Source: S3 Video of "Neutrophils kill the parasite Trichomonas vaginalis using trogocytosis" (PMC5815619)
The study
The authors mix neutrophils freshly isolated from human donor blood with the motile, flagellated parasite Trichomonas vaginalis (strain G3) and study how the two cell types interact.

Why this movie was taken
To view the early stage of contact in three dimensions, after 2D live imaging. Neutrophils are labelled with Cell Tracker Deep Red (magenta). Parasite surface proteins are biotinylated and stained with streptavidin-Alexa 488 (green). Propidium iodide, which enters cells whose membrane is breached, is in the medium (red in the paper's other live imaging). There is about one parasite per ten neutrophils, with 10% human serum, at 37 °C; no inhibitor is mentioned. Single panel: 3D reconstruction of deconvolved confocal stacks, one stack about every 1.5 to 2 s. In the matching figure the volume is cut midway through z to show the inside of the neutrophils; how much of the movie is cut this way is not stated. Printed clock about 46 to 89 s. Scale bar 5 µm.

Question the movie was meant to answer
Where is the green parasite surface label relative to the neutrophils over time, and does any cell take up propidium iodide?

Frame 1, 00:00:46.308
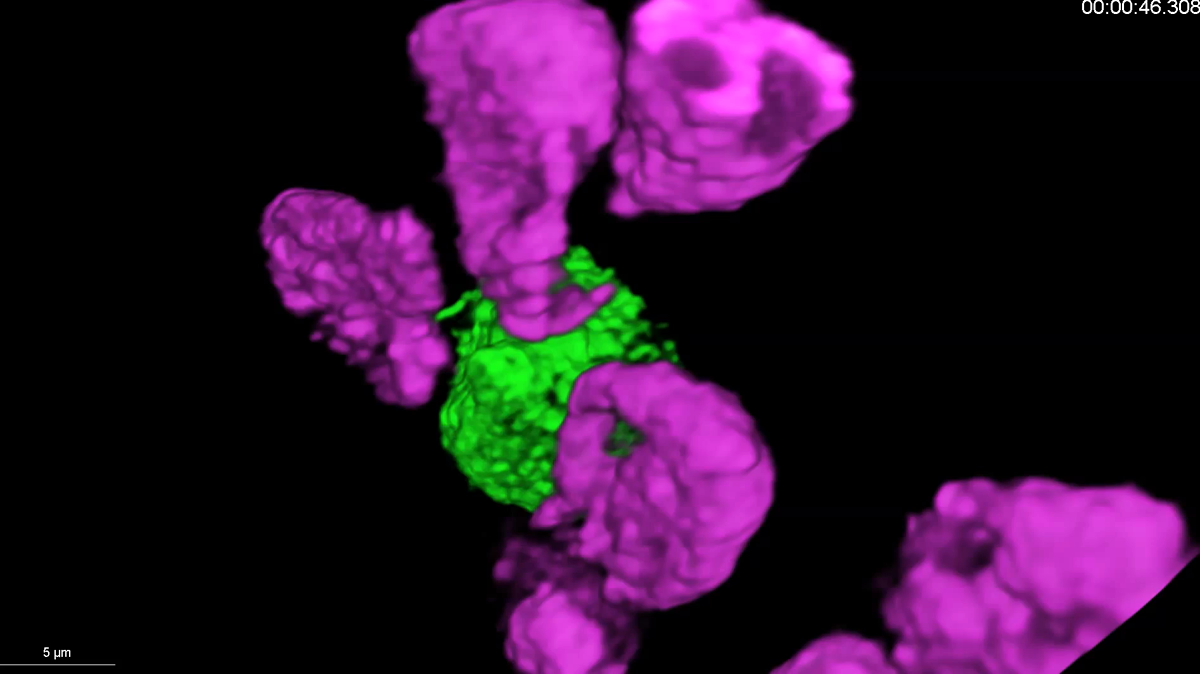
Human neutrophils crowd around a single *Trichomonas vaginalis*, and at least two already hold it. Neutrophils normally find microbes by chemotaxis, grip serum-coated surfaces through complement and Fc receptors, and push actin-driven protrusions around them. They can then engulf the target, release granule contents or extracellular traps, or bite off pieces. This parasite is a hard meal: it swims by flagella and, at roughly 10 µm across here, is about as large as its attackers, so one neutrophil would struggle to swallow it whole.

One neutrophil has stretched into a column, its narrow end pressed on the parasite with a short finger along the surface, which suggests a polarised, probably actin-rich front. A second curves over the opposite flank like a partial cup, and a third lies almost touching a thin, labelled strand that may be a flagellum. Most of the biotin-streptavidin label still outlines one parasite body. A patch visible through an opening in the cupping neutrophil could be ingested surface or simply parasite lying behind it, and small specks at the parasite's edge could be membrane projections or fragments. No propidium iodide signal is evident, so there is no sign yet of breached membranes. The test is whether parasite surface moves into neutrophils, and whether that precedes death.

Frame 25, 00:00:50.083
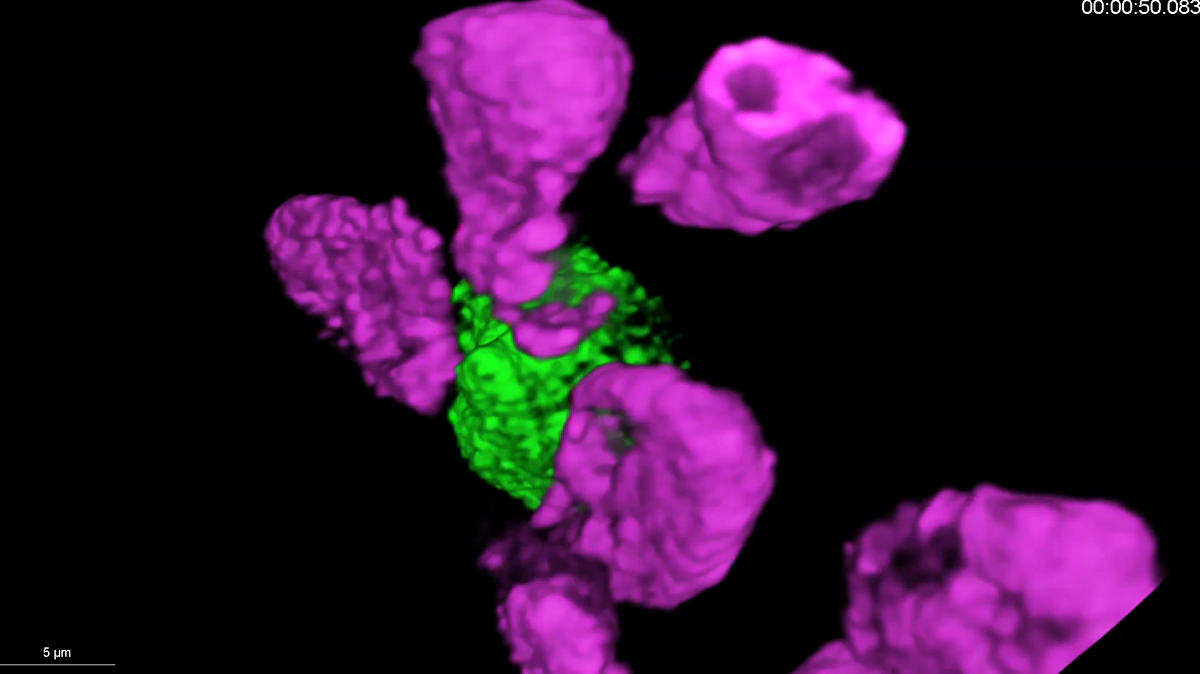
The attack is tightening around the parasite through local remodelling of neutrophil fronts over about 4 s, fast enough for actin-driven protrusion. The columnar neutrophil keeps its hold, but its contact tip has reshaped into separate lobes. A rounded knob sits at its neck, and a curved lip spreads along the parasite with labelled surface showing between them. This looks like a front working around or pinching a patch of membrane, though no piece has visibly come free. The neutrophil on the parasite's far flank has filled out and now abuts it, and the flagellum-like strand there is no longer visible, probably bent or covered. The opening in the cupping cell has narrowed over its labelled patch, so that patch is still not proof of uptake.

Between the two gripping cells, the parasite's label has become dimmer and lacier, which could mean surface stretching, ruffling or loss, or patchy staining at the edge of the reconstruction. The unattached neighbour has drawn back. No propidium iodide appears.

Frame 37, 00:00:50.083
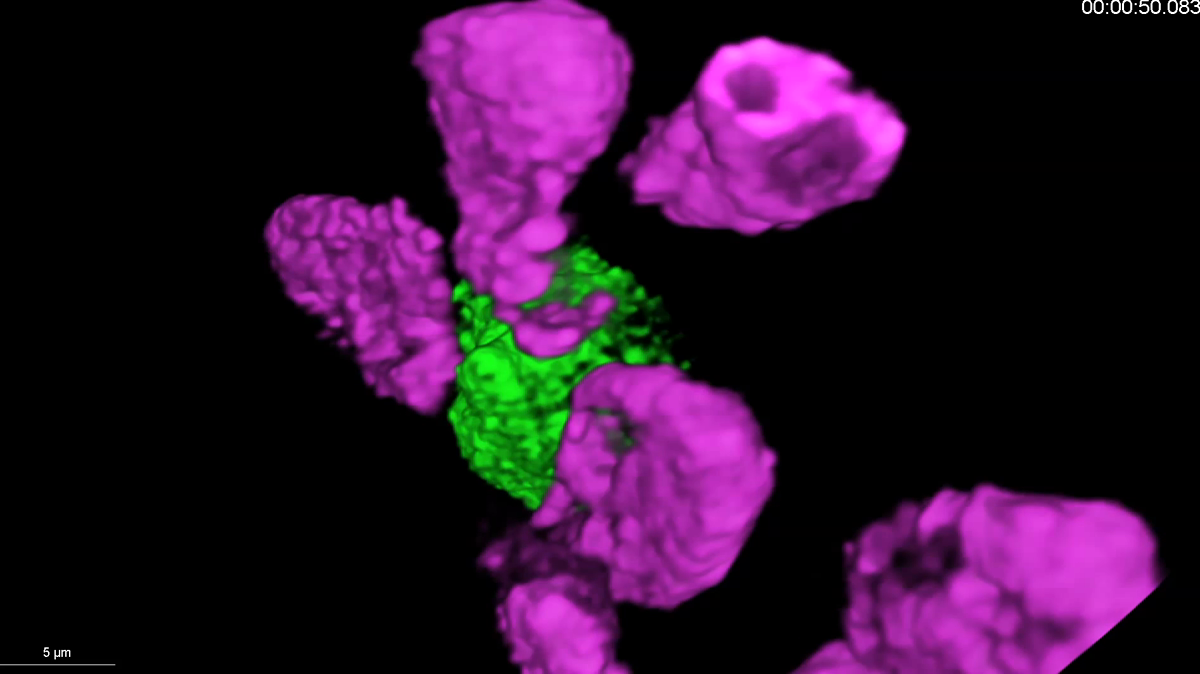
The cells cannot be said to have done anything new here: the printed clock still reads 50.083 s, so this is the same time point held on screen. The unchanged contacts therefore do not show that the neutrophils have stalled or that the parasite has been immobilised.

The held view does call for caution about the curved lip on the parasite. Labelled parasite surface separates it from the columnar neutrophil's knob, so I earlier assigned it to that cell too firmly. It could be joined out of view, or be part of another neutrophil reaching around from behind. If it is one cell's front, the labelled strip between knob and lip would be membrane being straddled, a plausible prelude to biting or engulfment, but the strip remains continuous with the parasite body. There is still no clear internalised piece and no evident propidium iodide signal.

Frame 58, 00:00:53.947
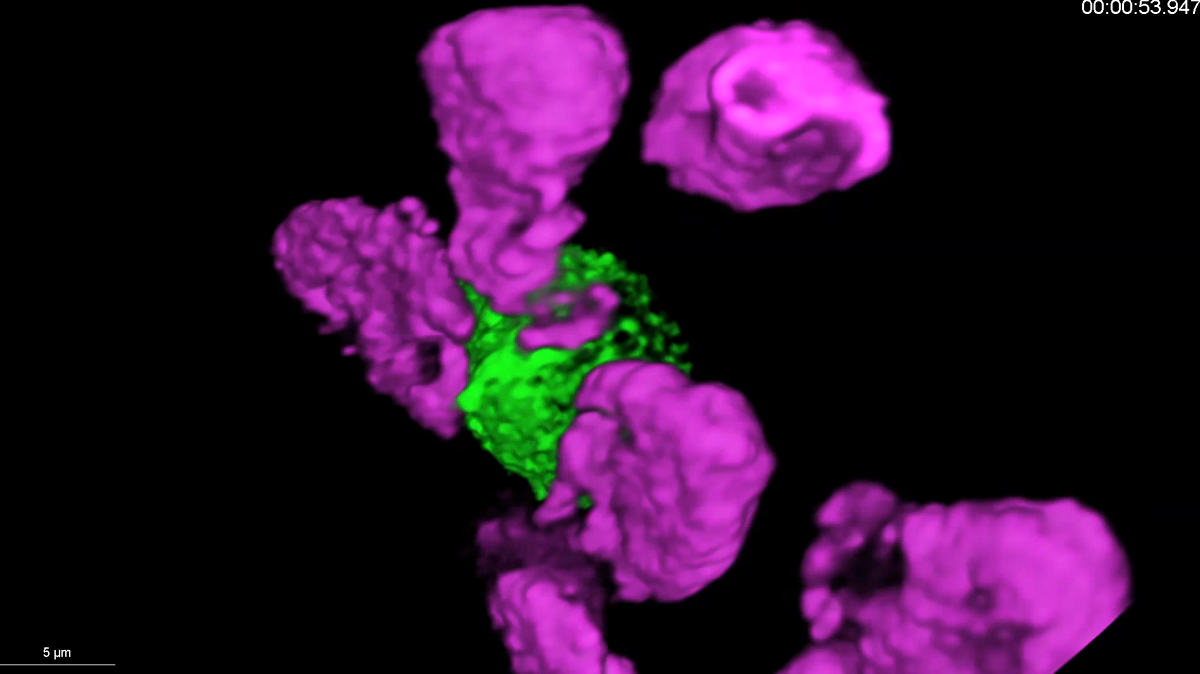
The neutrophils are enclosing small areas of parasite surface rather than wrapping the whole body. The lip on the parasite has opened into a near-complete ring around a dim, labelled island, and its upper arm now appears to run close to the columnar neutrophil's front. That favours one cell's actin-driven cup, such as might precede a bite, though a second cell reaching from behind remains possible. The island has not been seen to leave the parasite.

The neutrophil on the far flank presses closer. A pit opened near its contact and then widened, perhaps a cup or vacuole cut open by the reconstruction, but it holds no clear parasite label. Beside it, the parasite's outline has become drawn out and angular, suggesting traction or its own shape change. In the cupping cell, the labelled patch has nearly vanished, so it cannot count as stable uptake; a tiny speck at that cell's lower edge could be a fragment or a membrane tip. The unattached neighbour has rounded up, and no propidium iodide is evident.

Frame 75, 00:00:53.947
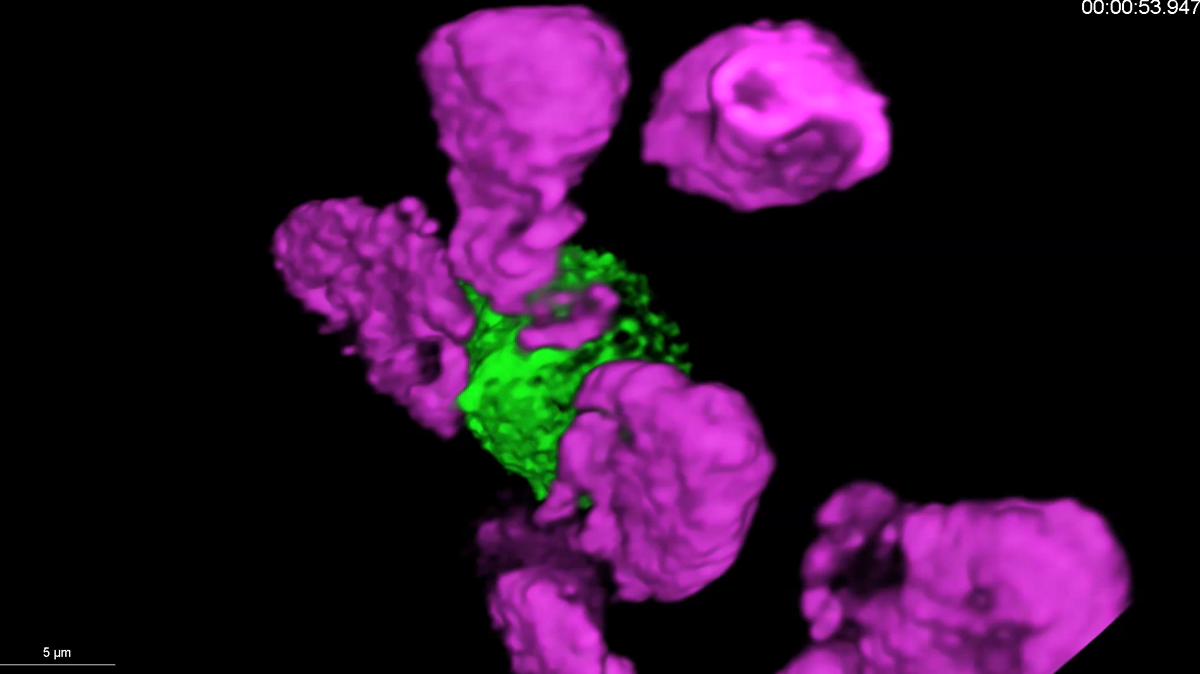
The cells show no new behaviour, because the printed clock stays at 53.947 s and this is the same time point held on screen. The unchanged contacts say nothing about whether the neutrophils have paused or whether the parasite can still swim.

The held view does limit how I read the ring on the parasite. The neutrophil material forms a clear lower arm, but the upper side is faint and blends into dim parasite label, so "near-complete ring" was a little too strong. It may be a cup pressed into the parasite, with membrane at its base, or a protrusion from behind showing through the lacy, weakly labelled surface. Only the first would be a likely start to biting. Telling them apart needs the next time points: a bite should carry labelled membrane away into the neutrophil. So far most label remains on the parasite body, and no propidium iodide is evident.

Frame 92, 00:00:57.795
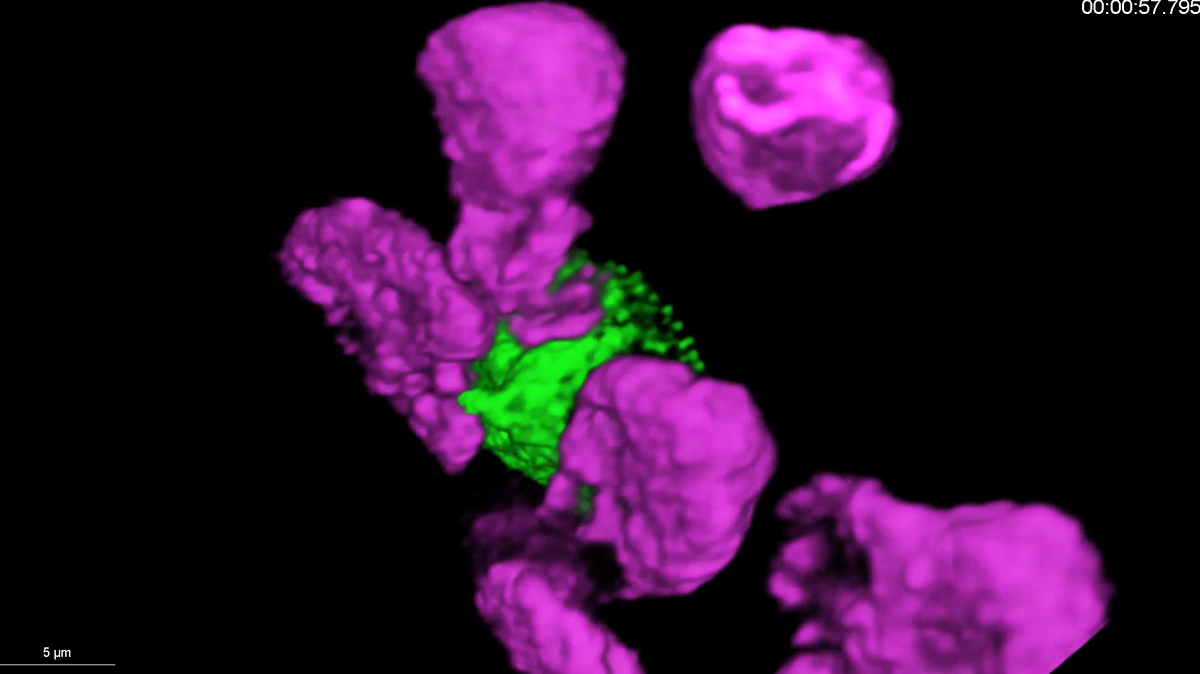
The columnar neutrophil is consolidating its grip by closing its front over parasite membrane. Over about 4 s, the labelled island inside the ring first narrows to a slit, then is largely covered as the lip joins the cell's contact tip. This favours a single neutrophil's front over a second cell reaching from behind. Actin-driven cup closure probably powers it, but the island may simply be hidden, and no labelled piece is seen travelling into the cell.

The far-flank neutrophil has spread along the parasite until it meets the columnar cell, leaving less surface exposed between them. Its pit has filled in, which makes a transient surface fold likelier than a stable vacuole. The exposed parasite surface is drawn into a smooth ridge with a pointed corner at this contact, consistent with pulling. Its opposite edge breaks into beads, possibly fragmenting membrane but equally weak label rendered as dots. A labelled speck persists beside the cupping cell, not clearly inside it. No propidium iodide is evident.

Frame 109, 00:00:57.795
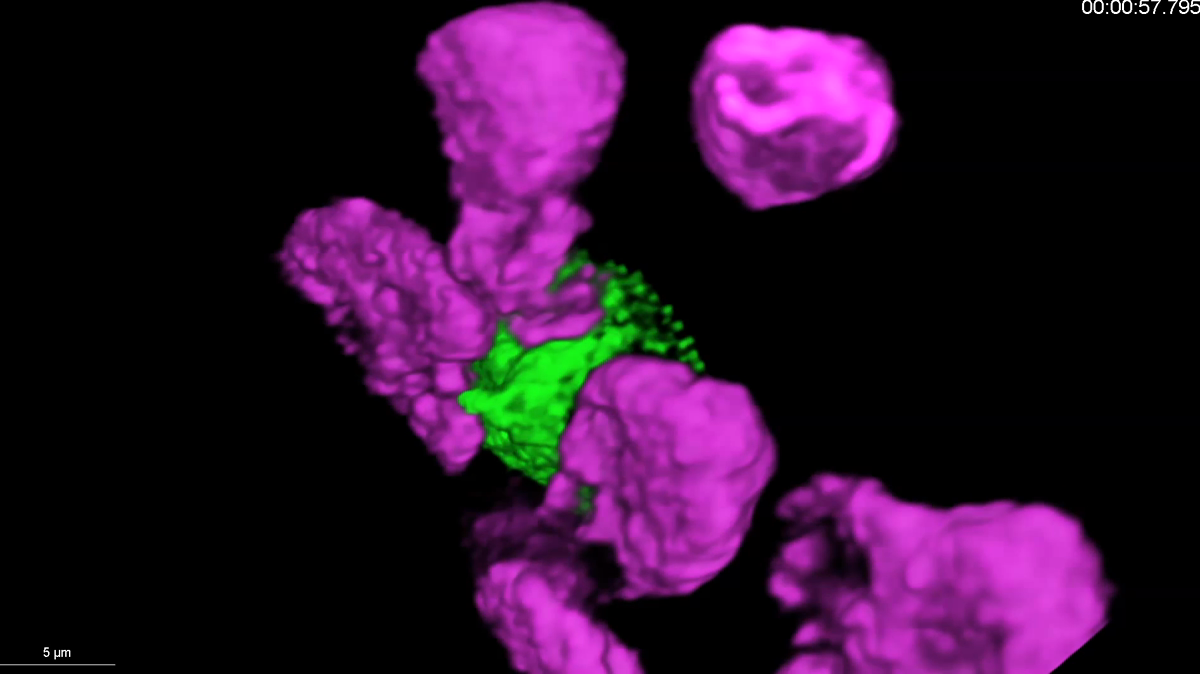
The cells show no new behaviour, because the printed clock stays at 57.795 s and this is the same time point held on screen. The unchanged grip therefore does not show that the neutrophils have stalled or that the parasite has stopped moving.

The held view qualifies two readings. A wedge of parasite label still lies between the columnar neutrophil's tip and its lip, running toward the beaded edge, so the front has closed from one side only and "largely covered" was slightly too strong. That membrane is still probably attached to the parasite. The dim speck by the cupping neutrophil sits in a notch between a small knob and the main cell body, close to the parasite's lower end. It could be a fragment being gripped, or a strand of parasite surface passing behind the knob. Neither site shows label enclosed within a neutrophil, and no propidium iodide is evident.

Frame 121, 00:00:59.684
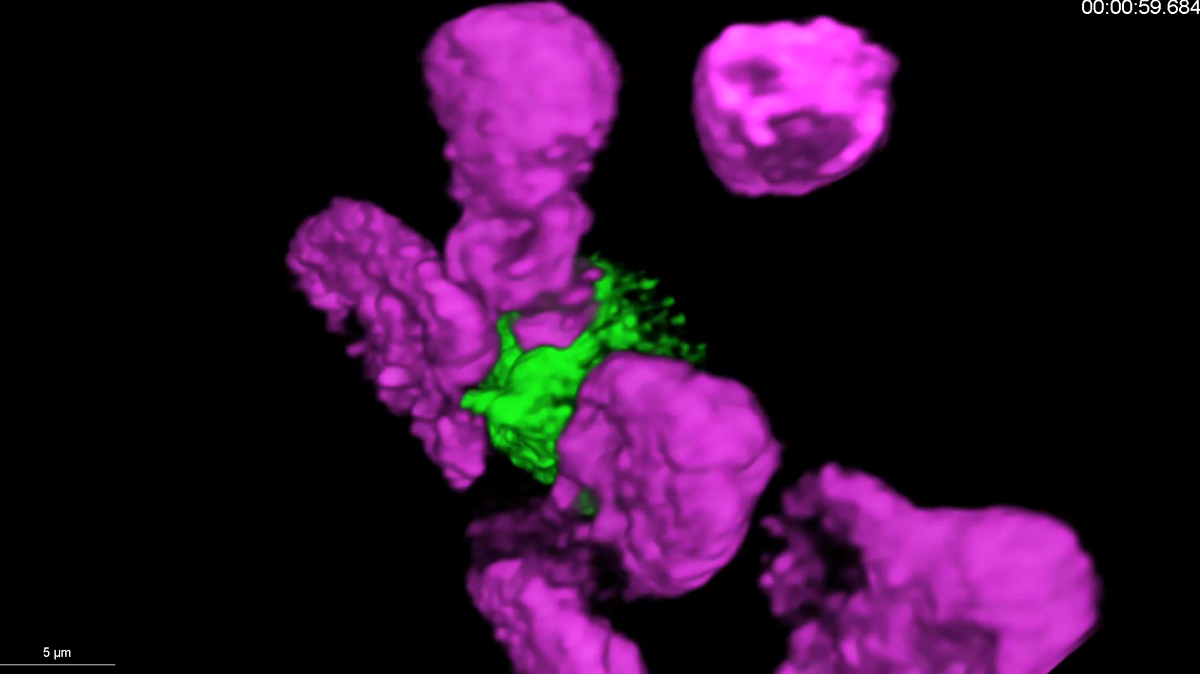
The columnar neutrophil is sinking its front deeper into the parasite's surface rather than merely resting on it. In about 2 s the labelled wedge between its tip and lip has all but gone, leaving neutrophil material almost continuous there. The parasite's edge beneath now curves inward, with a narrow labelled spur rising beside the lip toward the contact with the far-flank neutrophil. That fits an actin-driven front indenting the parasite while a membrane fold stays pinned at its side, as in an early bite. The wedge may have been covered or withdrawn, however, and no labelled piece is seen inside the neutrophil.

The far-flank contact also holds a sharper labelled point, consistent with local traction. The parasite's beaded free edge now looks more like short, frayed strands, perhaps membrane being stretched, though sparse label could produce the same texture. The dim speck beside the cupping neutrophil persists in its notch, more rounded but not demonstrably enclosed. No propidium iodide is evident, so gripping and deformation still precede any detectable membrane breach.

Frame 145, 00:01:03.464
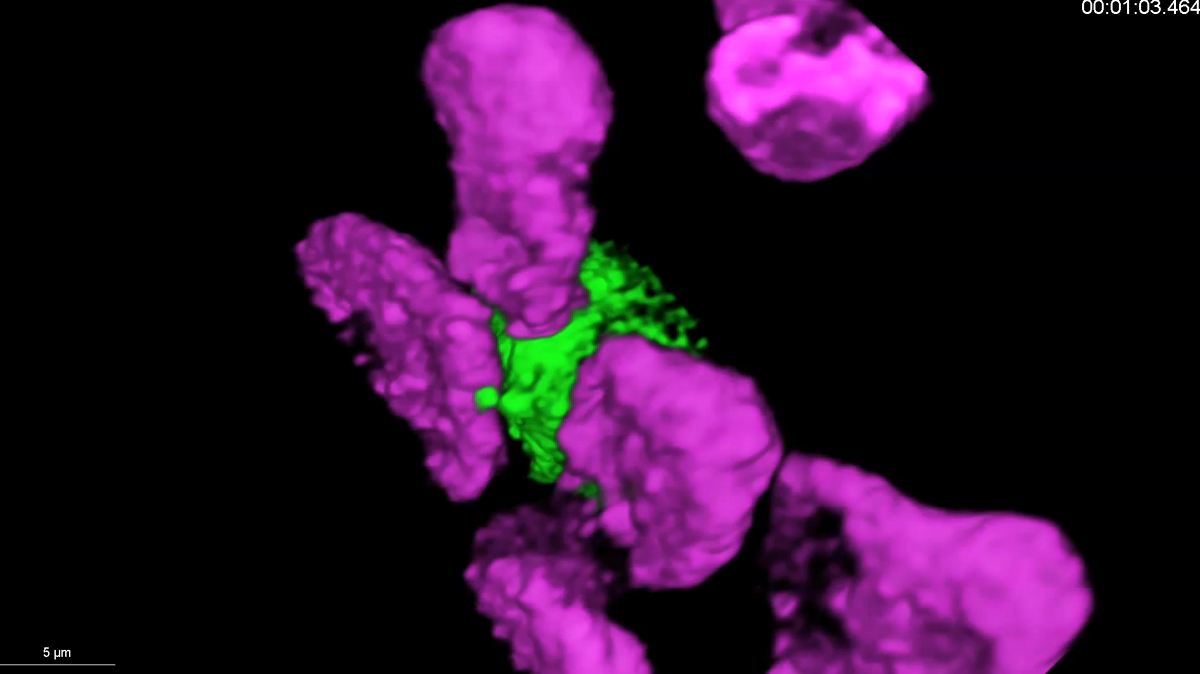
The far-flank neutrophil may be starting to nibble the parasite, since the labelled point at its edge has changed over about 4 s from a blunt nub to a round bead roughly 1 µm across. The bead now lies against this neutrophil and joins the parasite by, at most, a narrow neck. In trogocytosis, a grip followed by pulling and pinching draws out membrane this way. A parasite bleb or a fold seen end-on would look similar, and the bead is on the neutrophil's edge, not demonstrably inside it.

The columnar neutrophil's lip and tip have merged into one blunt front, supporting a single cell's closing front. The side spur has shrunk to a small patch between the two neutrophils, and the parasite surface exposed between the attackers has narrowed, probably through squeezing or covering. The frayed free edge filled in and became a lacy net, which weakens my suggestion of fragmentation. The speck by the cupping neutrophil is smaller and still ambiguous. Another neutrophil now reaches or nearly reaches the cupping cell. No propidium iodide is evident.

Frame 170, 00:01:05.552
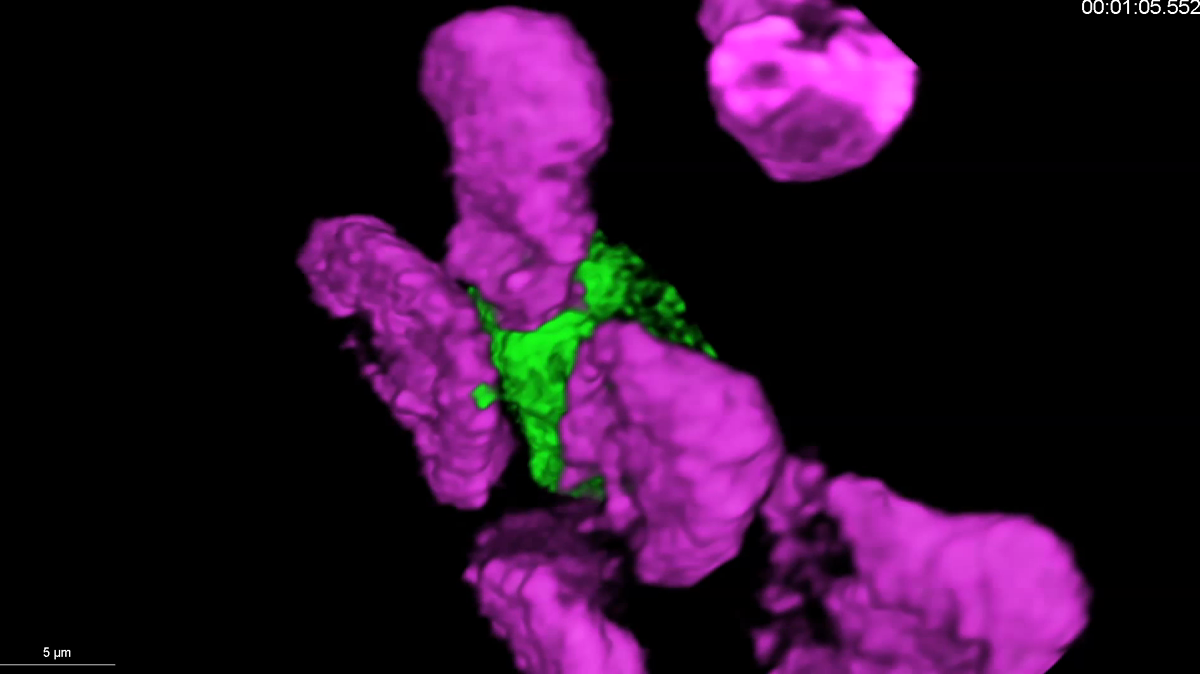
The far-flank neutrophil now holds a bead of parasite surface on a thinned neck. Over about 2 s, the nub of parasite surface facing the labelled bead flattens and the bead becomes more angular, opening a gap of roughly 0.5 to 1 µm. A faint labelled link still crosses that gap, and neutrophil membrane touches the bead's sides without clearly closing between it and the parasite. That is what trogocytosis would look like as adhesion and pulling draw the neck out. A parasite-made projection held by its tip could look the same, and neither scission nor uptake is shown.

The speck in the cupping neutrophil's notch has become a strip running into the parasite's lower end, so it is probably attached surface passing behind that cell, not a fragment. The side spur has lengthened again into a thin strand between the columnar and far-flank cells, consistent with a membrane fold pulled between them. The columnar cell keeps its indenting grip, and no propidium iodide is evident.

